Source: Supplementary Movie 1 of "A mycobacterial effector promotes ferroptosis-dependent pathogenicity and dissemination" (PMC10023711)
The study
The authors ask whether proteins secreted by Mycobacterium tuberculosis, among them the phosphatase PtpA, affect ferroptosis (an iron-dependent cell death driven by lipid peroxidation) in human host cells, using cultured cells, infection and mice.

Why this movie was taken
It is the wild-type half of a pair; the other movie shows U937 cells stably expressing PtpA under the same treatment. Here wild-type human monocyte-like U937 cells, not infected, were treated with 2 µM RSL3, an inhibitor of GPX4 used to induce ferroptosis, then incubated with 5 µg/mL propidium iodide (PI). Single panel: cells in grey, with PI in red overlaid; PI marks dead cells. Live imaging on a Leica SP8 confocal microscope at 37 °C and 5% CO2. The legend gives one image every 5 min over 6 h, but the file has only 46 frames, so the exact time per frame is unsure; no clock is printed. The delay between adding RSL3 and the first frame is not stated. Scale bar 25 µm.

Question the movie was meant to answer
Do wild-type U937 cells change in appearance or take up PI during RSL3 treatment, and if so, how many and when?

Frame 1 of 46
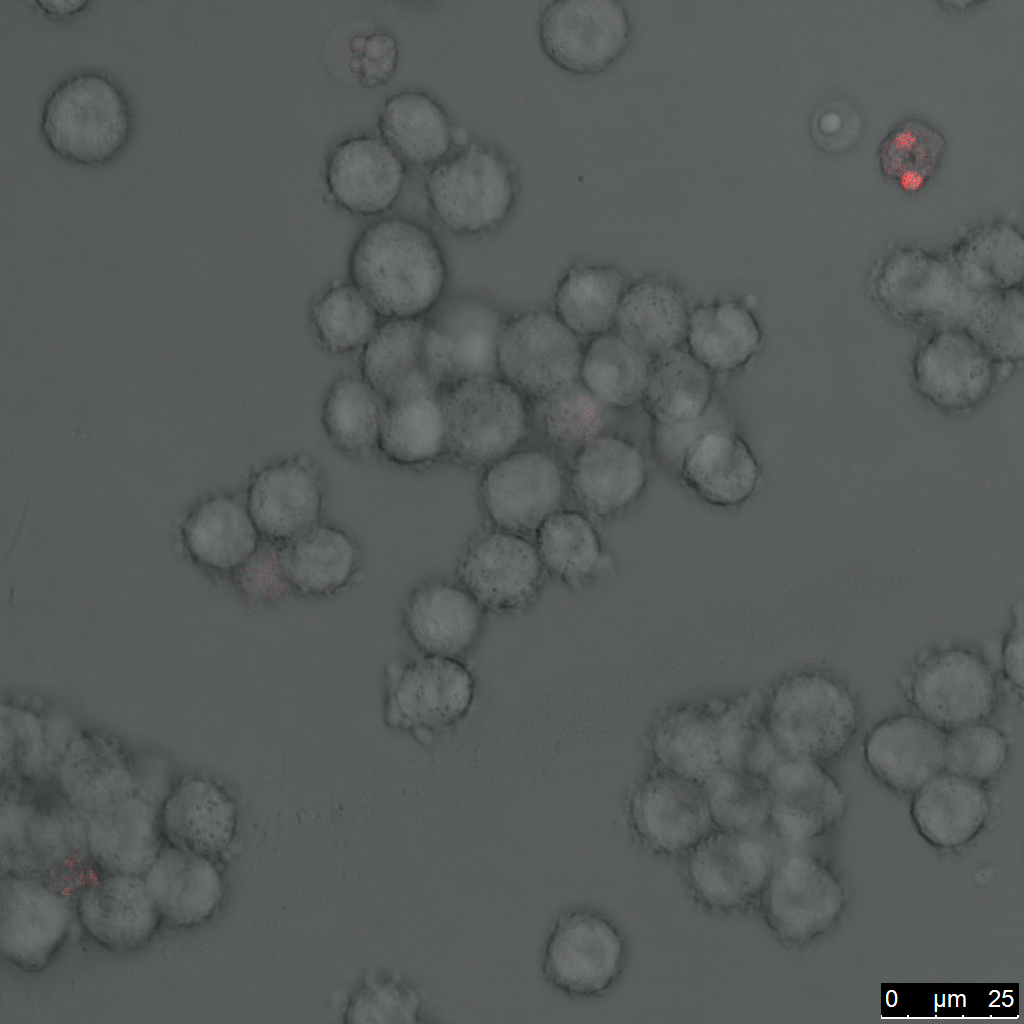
These are human monocyte-like U937 cells, which grow in suspension, so they sit as loose spheres about 15 µm across, singly or in clumps. Most still hold an intact plasma membrane: they exclude PI and keep round outlines with finely ruffled edges, as living monocytic cells do. A few carry small surface protrusions or dark granules, probably vesicles or lipid droplets, which alone do not indicate dying.

In such cells, iron and oxygen continually oxidise the polyunsaturated lipids of the membranes. GPX4 uses glutathione to reduce the resulting lipid hydroperoxides to harmless alcohols. RSL3 inhibits GPX4, so peroxides should build up and propagate until the membrane fails. PI, normally kept out, could then enter and fluoresce on binding nucleic acid. It therefore reports lost membrane integrity, not ferroptosis specifically.

Death is rare at this point. One shrunken, isolated cell has PI concentrated in two compact bodies, suggesting condensed, fragmented chromatin and perhaps an apoptotic cell that had already lost its membrane. Three fainter PI-positive bodies lie in or beside clumps. Above the upper trio, a dying cell has a different form: its contents have collapsed into a lobed body about 9 µm wide at one side of a thin, clear membrane balloon about 12 µm across, with only a trace of PI. Ballooning like this occurs in ferroptosis, but also in other lytic deaths and in late apoptotic cells. These may be background deaths, but since the time since RSL3 addition is unknown, early drug effects cannot be excluded.

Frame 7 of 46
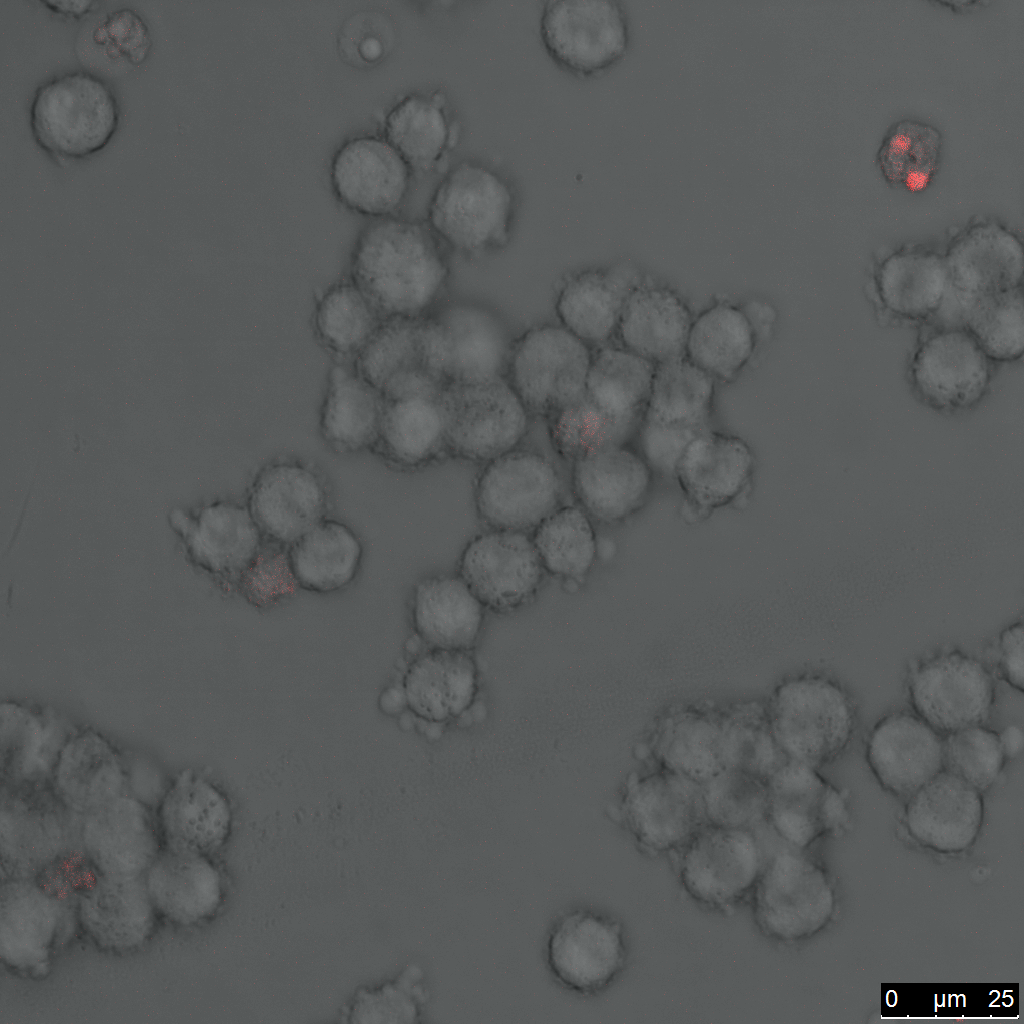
No additional cell has clearly lost its membrane barrier in roughly 30 to 50 minutes, depending on the true frame interval. The same dead cells hold PI, and the slightly stronger signal beneath the cluster of three comes from a body that was already marked and is now more sharply in focus, so it is not a new death. The ballooned cell has drifted away from the upper trio with only a faint trace of PI; its contents remain collapsed against one side of the clear membrane, so this swollen state lasts rather than bursting at once.

The living cells are more active at their surfaces. Rounded blebs now ring the lowest cell of the central chain, which already had protrusions, and others appear on the top cell of the upper trio, one cell of the group of three, and cells at clump edges. They change between frames, and the cells still exclude PI, so these are probably blebs in which the membrane lifts off the actin cortex under myosin-driven pressure and can retract. Monocytic cells also bleb when healthy, so this could be normal motility or early stress from lipid peroxidation. None of these cells shows the single large balloon often described in ferroptosis.

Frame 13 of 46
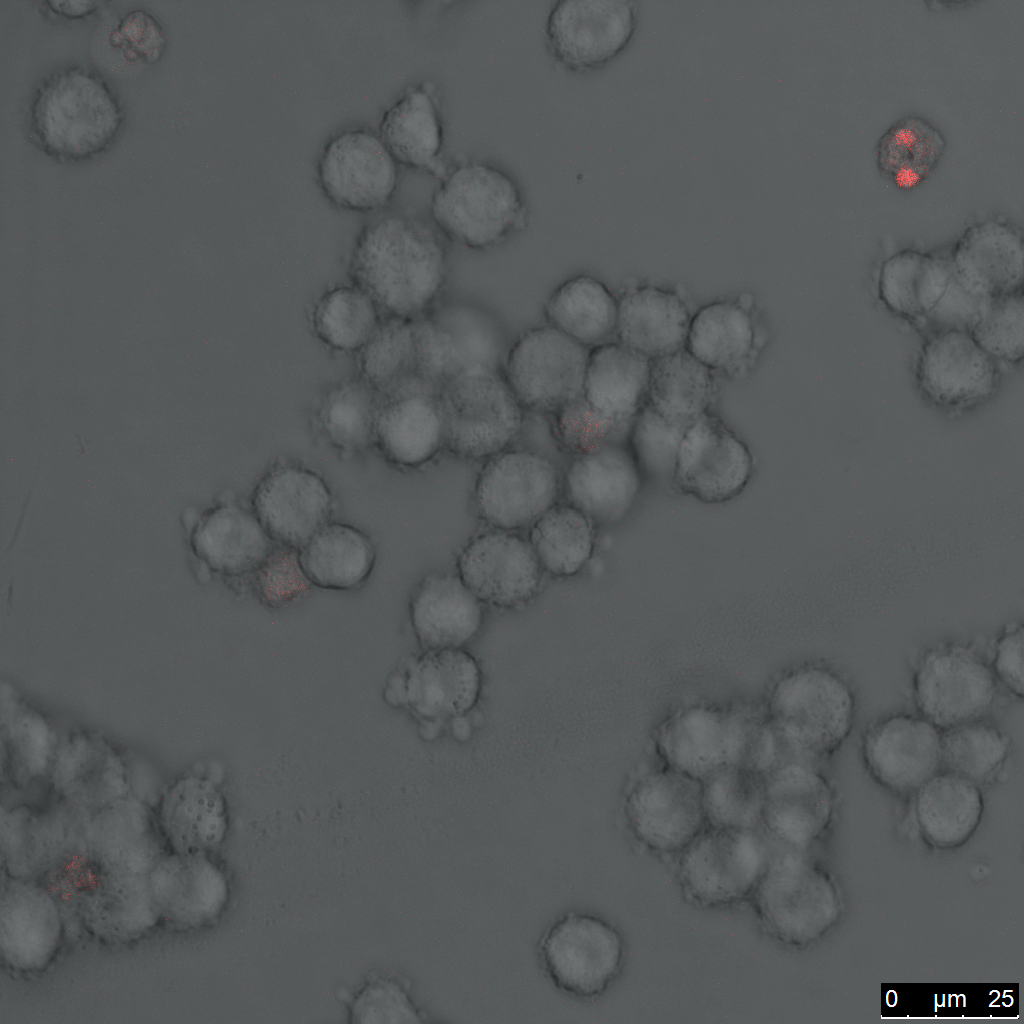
The living cells still hold their membrane barrier: PI remains confined to the bodies already marked, so no new death is evident 60 to 95 minutes or so into the recording. Their surfaces keep remodelling, and this interval supports the idea that many blebs are reversible. The cell at the lower right edge of the central clump, fringed with blebs before, is now much smoother, while the lowest cell of the chain still carries several rounded ones. The top cell of the upper trio has gone from round to a teardrop, with a narrow tip and a short process toward its neighbour. Retracting blebs and changing shape probably require a working actin cortex and ATP, so these cells seem to be functioning.

If RSL3 has already blocked GPX4, peroxides may be rising unseen. In other cells, FSP1 with coenzyme Q10, and ESCRT-III membrane repair, can delay rupture; slow drug action or resistance would look the same here.

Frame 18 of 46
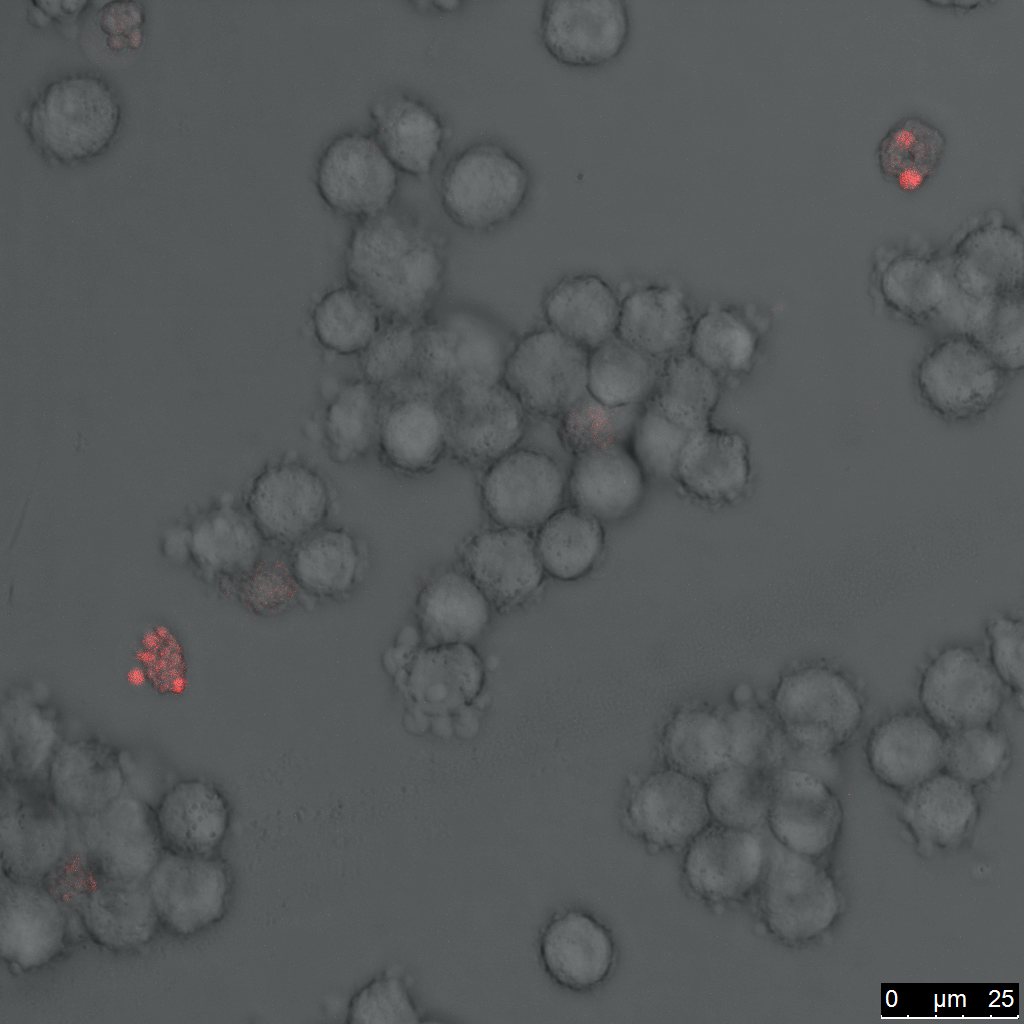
The resident cells still keep PI out roughly 85 to 135 minutes into the recording. The one new PI-positive body is not a cell seen dying here: it appears already stained in open medium below the group of three, where no cell had been, then drifts toward that group. It is small, with PI in several compact lumps, so it is probably a corpse with fragmented chromatin that floated or settled in. That pattern resembles late apoptosis more than ferroptosis, but its history is unseen.

Surface activity is spreading. The lowest chain cell now wears blebs around much of its edge, its neighbour in the group of three has gone from smooth to finely blebbed, and the leftmost cell there pushes out a larger bleb. The teardrop cell has drawn in its upper tip and the process toward its neighbour, but now tapers at its other end, so it is changing shape rather than settling into a sphere. More blebbing could mean peroxidation is weakening membrane–cortex attachment, or simply ordinary motility; intact PI exclusion cannot separate these.

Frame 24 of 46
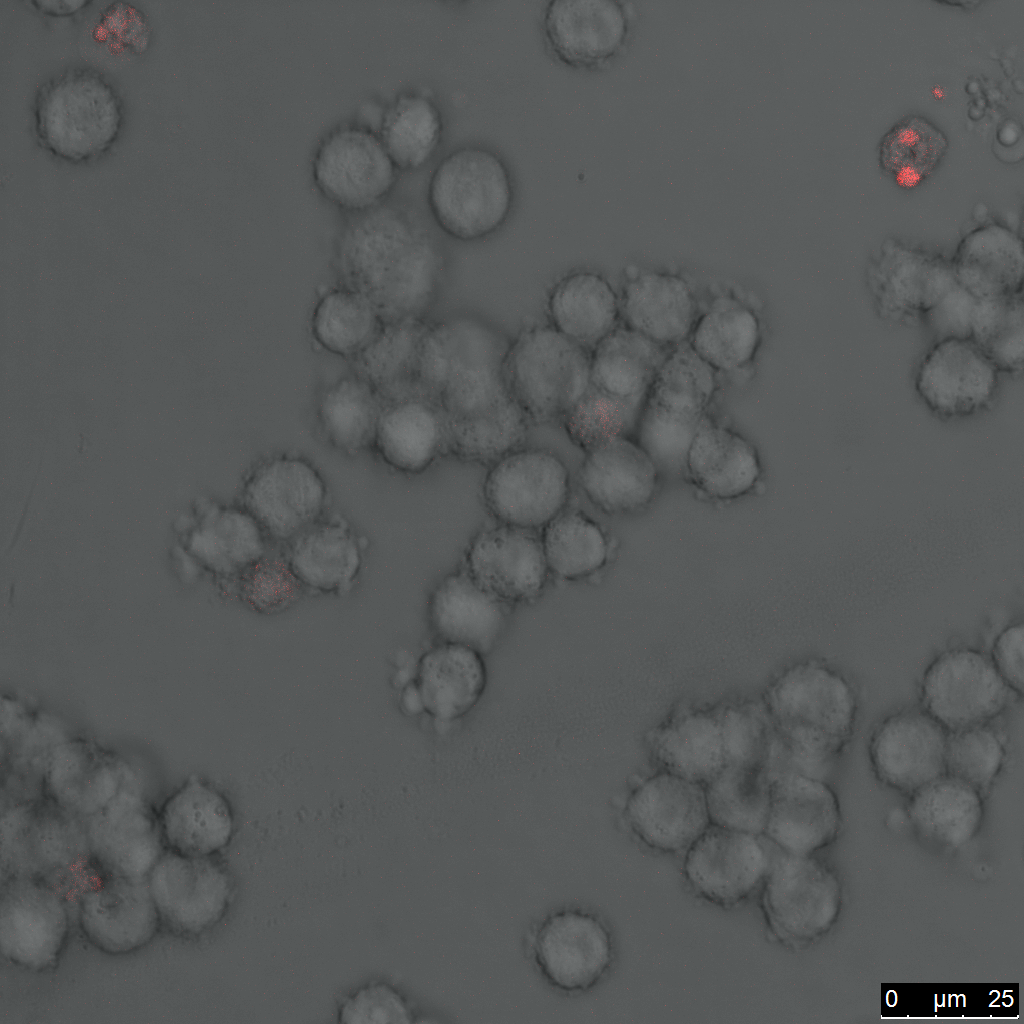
One dying cell loses its membrane barrier in this interval, roughly 115 to 185 minutes into the recording. The ballooned cell, now near the upper left, had held almost no PI; its lobes then begin to fill, and its signal roughly triples within a few frames. The rise is stepwise and sustained and reaches several lobes, so PI is probably entering through a newly permeable membrane rather than merely rotating into view. In ferroptosis and in late apoptotic cells, swelling is thought to activate NINJ1, whose clusters admit small dyes before full rupture (PMC10987646, PMC10657445). Neither lipid peroxides nor caspases are reported here, so the route to death stays open.

The intact cells still keep PI out. The fragmented corpse below the group of three drifted out of view, so it was passing through, and its death should not be counted here. Beside the isolated dead cell, PI-negative vesicles and a tiny PI-positive fragment have appeared, probably debris drifting in from a cell that died elsewhere.

The large cell beneath the upper trio has lost its crisp outline, either because it is lifting out of focus or because its contents are becoming dilute. Blebbing elsewhere has shifted rather than advanced: the lowest chain cell has lost many of its blebs, while the right cell of the group of three has gained more. That turnover suggests working cortical contractility.

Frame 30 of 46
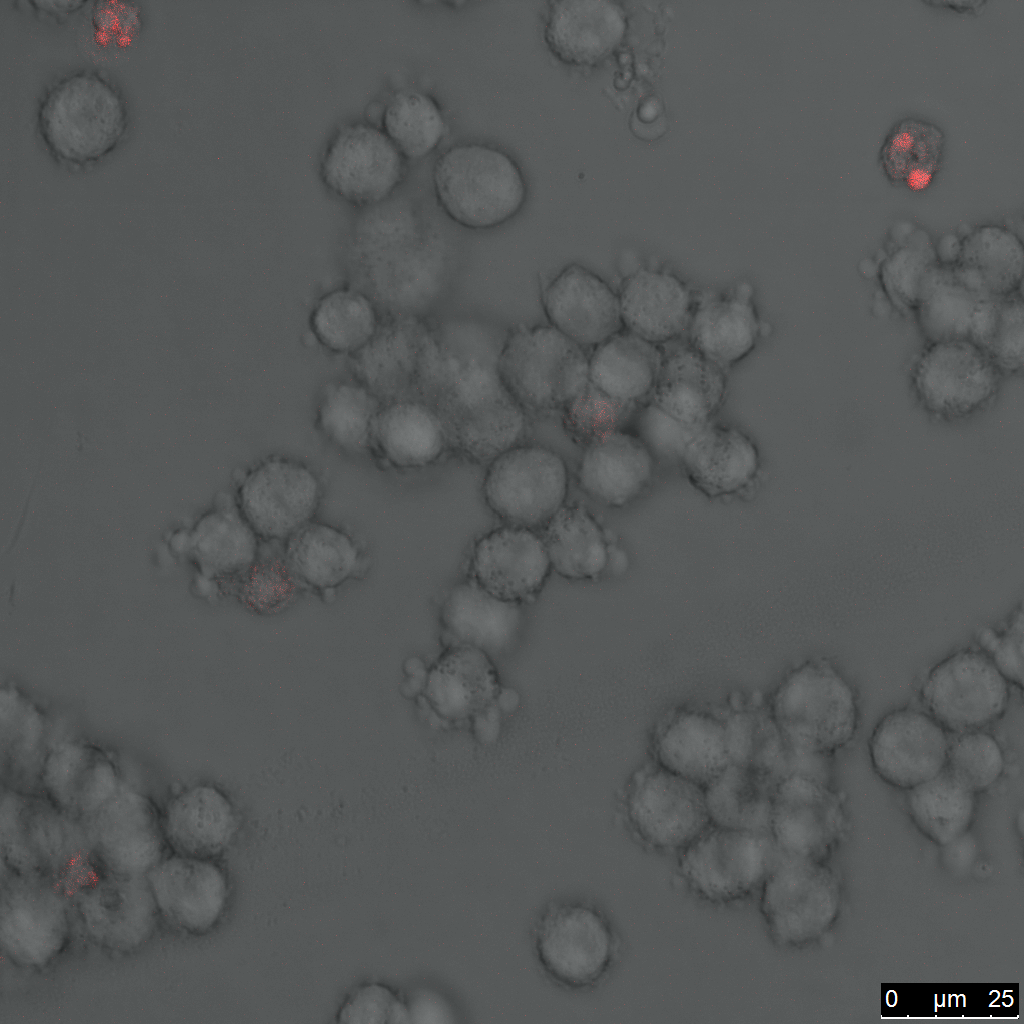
The intact cells still keep PI out roughly 145 to 230 minutes into the recording, but more of them now make larger, rounder blebs. The lowest chain cell, which had kept blebs mainly on one side, has them on both flanks. The left cell of the right-edge clump has replaced a fine fringe with distinct spheres, and the lowest cell of the group of four on the right has tapered toward a bleb at its tip. Blebs on the upper right cell of the central clump appeared and vanished between successive images, so the cortex is probably still re-forming and pulling membrane back. Coarser blebs could reflect weaker membrane–cortex attachment as peroxides build up, or just stronger contractility.

The ballooned cell near the upper left keeps filling: its PI signal is about 1.7 times that of the previous note and now marks more of its lobes, as expected if the membrane stays permeable and the dye goes on reaching nucleic acid. The large cell beneath the upper trio has faded to a granular outline without clear PI, so its membrane state is uncertain. The vesicle cluster that lay near the isolated dead cell has drifted away, confirming that it was loose debris.

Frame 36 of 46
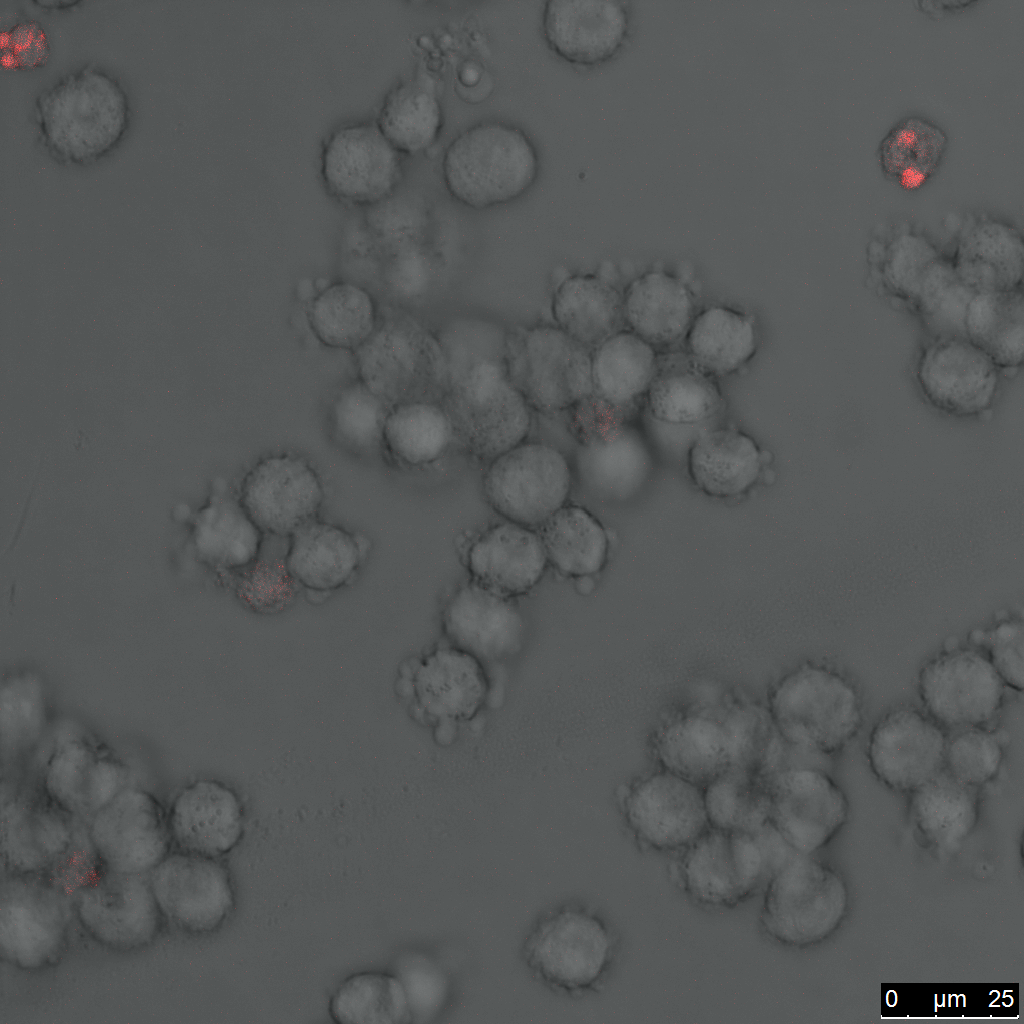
Most U937 cells still keep PI out roughly 175 to 280 minutes into the recording, and their blebbing is again being redistributed rather than leading to rupture. Along the upper edge of the central clump, a smooth, pointed cell rounded up and grew blebs while its rightmost neighbour lost most of its own. The cell beside the chain also smoothed, and the lowest cell of the group of four has largely lost its tapered tip. This recovery weakens the idea that the coarser blebs I noted marked progressive membrane–cortex failure; actin and myosin probably can still re-form the cortex and retract membrane.

The large cell beneath the upper trio does not recover in this way. It has broken up into pale lobes with dark granules between them, and PI in it is not yet clearly above background; it may be swelling and losing contents, or blebbing out of the focal plane. The largest cell of the trio itself has become more oval. This could precede division, but no clear furrow shows. The ballooned cell near the upper left gained still more PI before drifting to the field edge; its departure would not mean recovery. Intact membranes elsewhere fit effective lipid repair, resistance or slow RSL3 action, without distinguishing them.

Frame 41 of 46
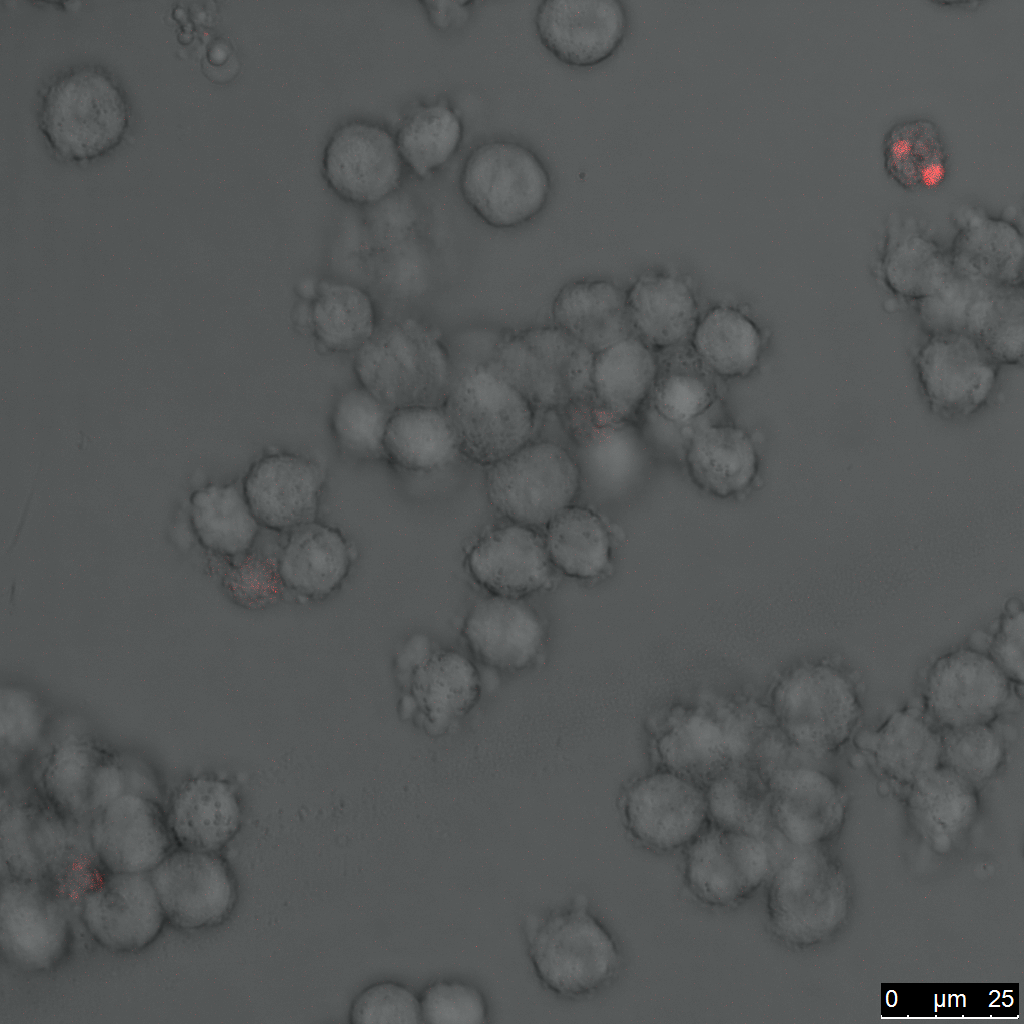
One resident cell now probably begins to leak, roughly 200 to 320 minutes into the recording. In the faded, granular cell beneath the upper trio, a weak, patchy PI signal rises above that of intact cells. Its outline and contrast were lost well before the dye appeared, an order that fits swelling and dilution of contents before permeabilisation. It lies partly out of focus, so its true PI content cannot be judged, and no compact nucleus lights up.

The other residents keep PI out. The left cell of the group of four first drew into a small, smooth sphere within a collar of ragged blebs, then spread out again, ragged and blebbed. This violent alternation could be strong myosin contraction in a living cell or the blebbing phase of apoptosis. The largest cell of the upper trio has returned to a sphere without dividing, so its oval shape was transient and the division I suggested is not supported. Its teardrop neighbour pulled in the protrusion that pointed away from the trio and formed a new tip between the other two cells.

The left cell of the group of three has smoothed, while the lowest chain cell carries much larger lobes on one side. There the cortex may be detaching over wider areas, perhaps from lipid damage, but its earlier recoveries mean this need not lead to death.

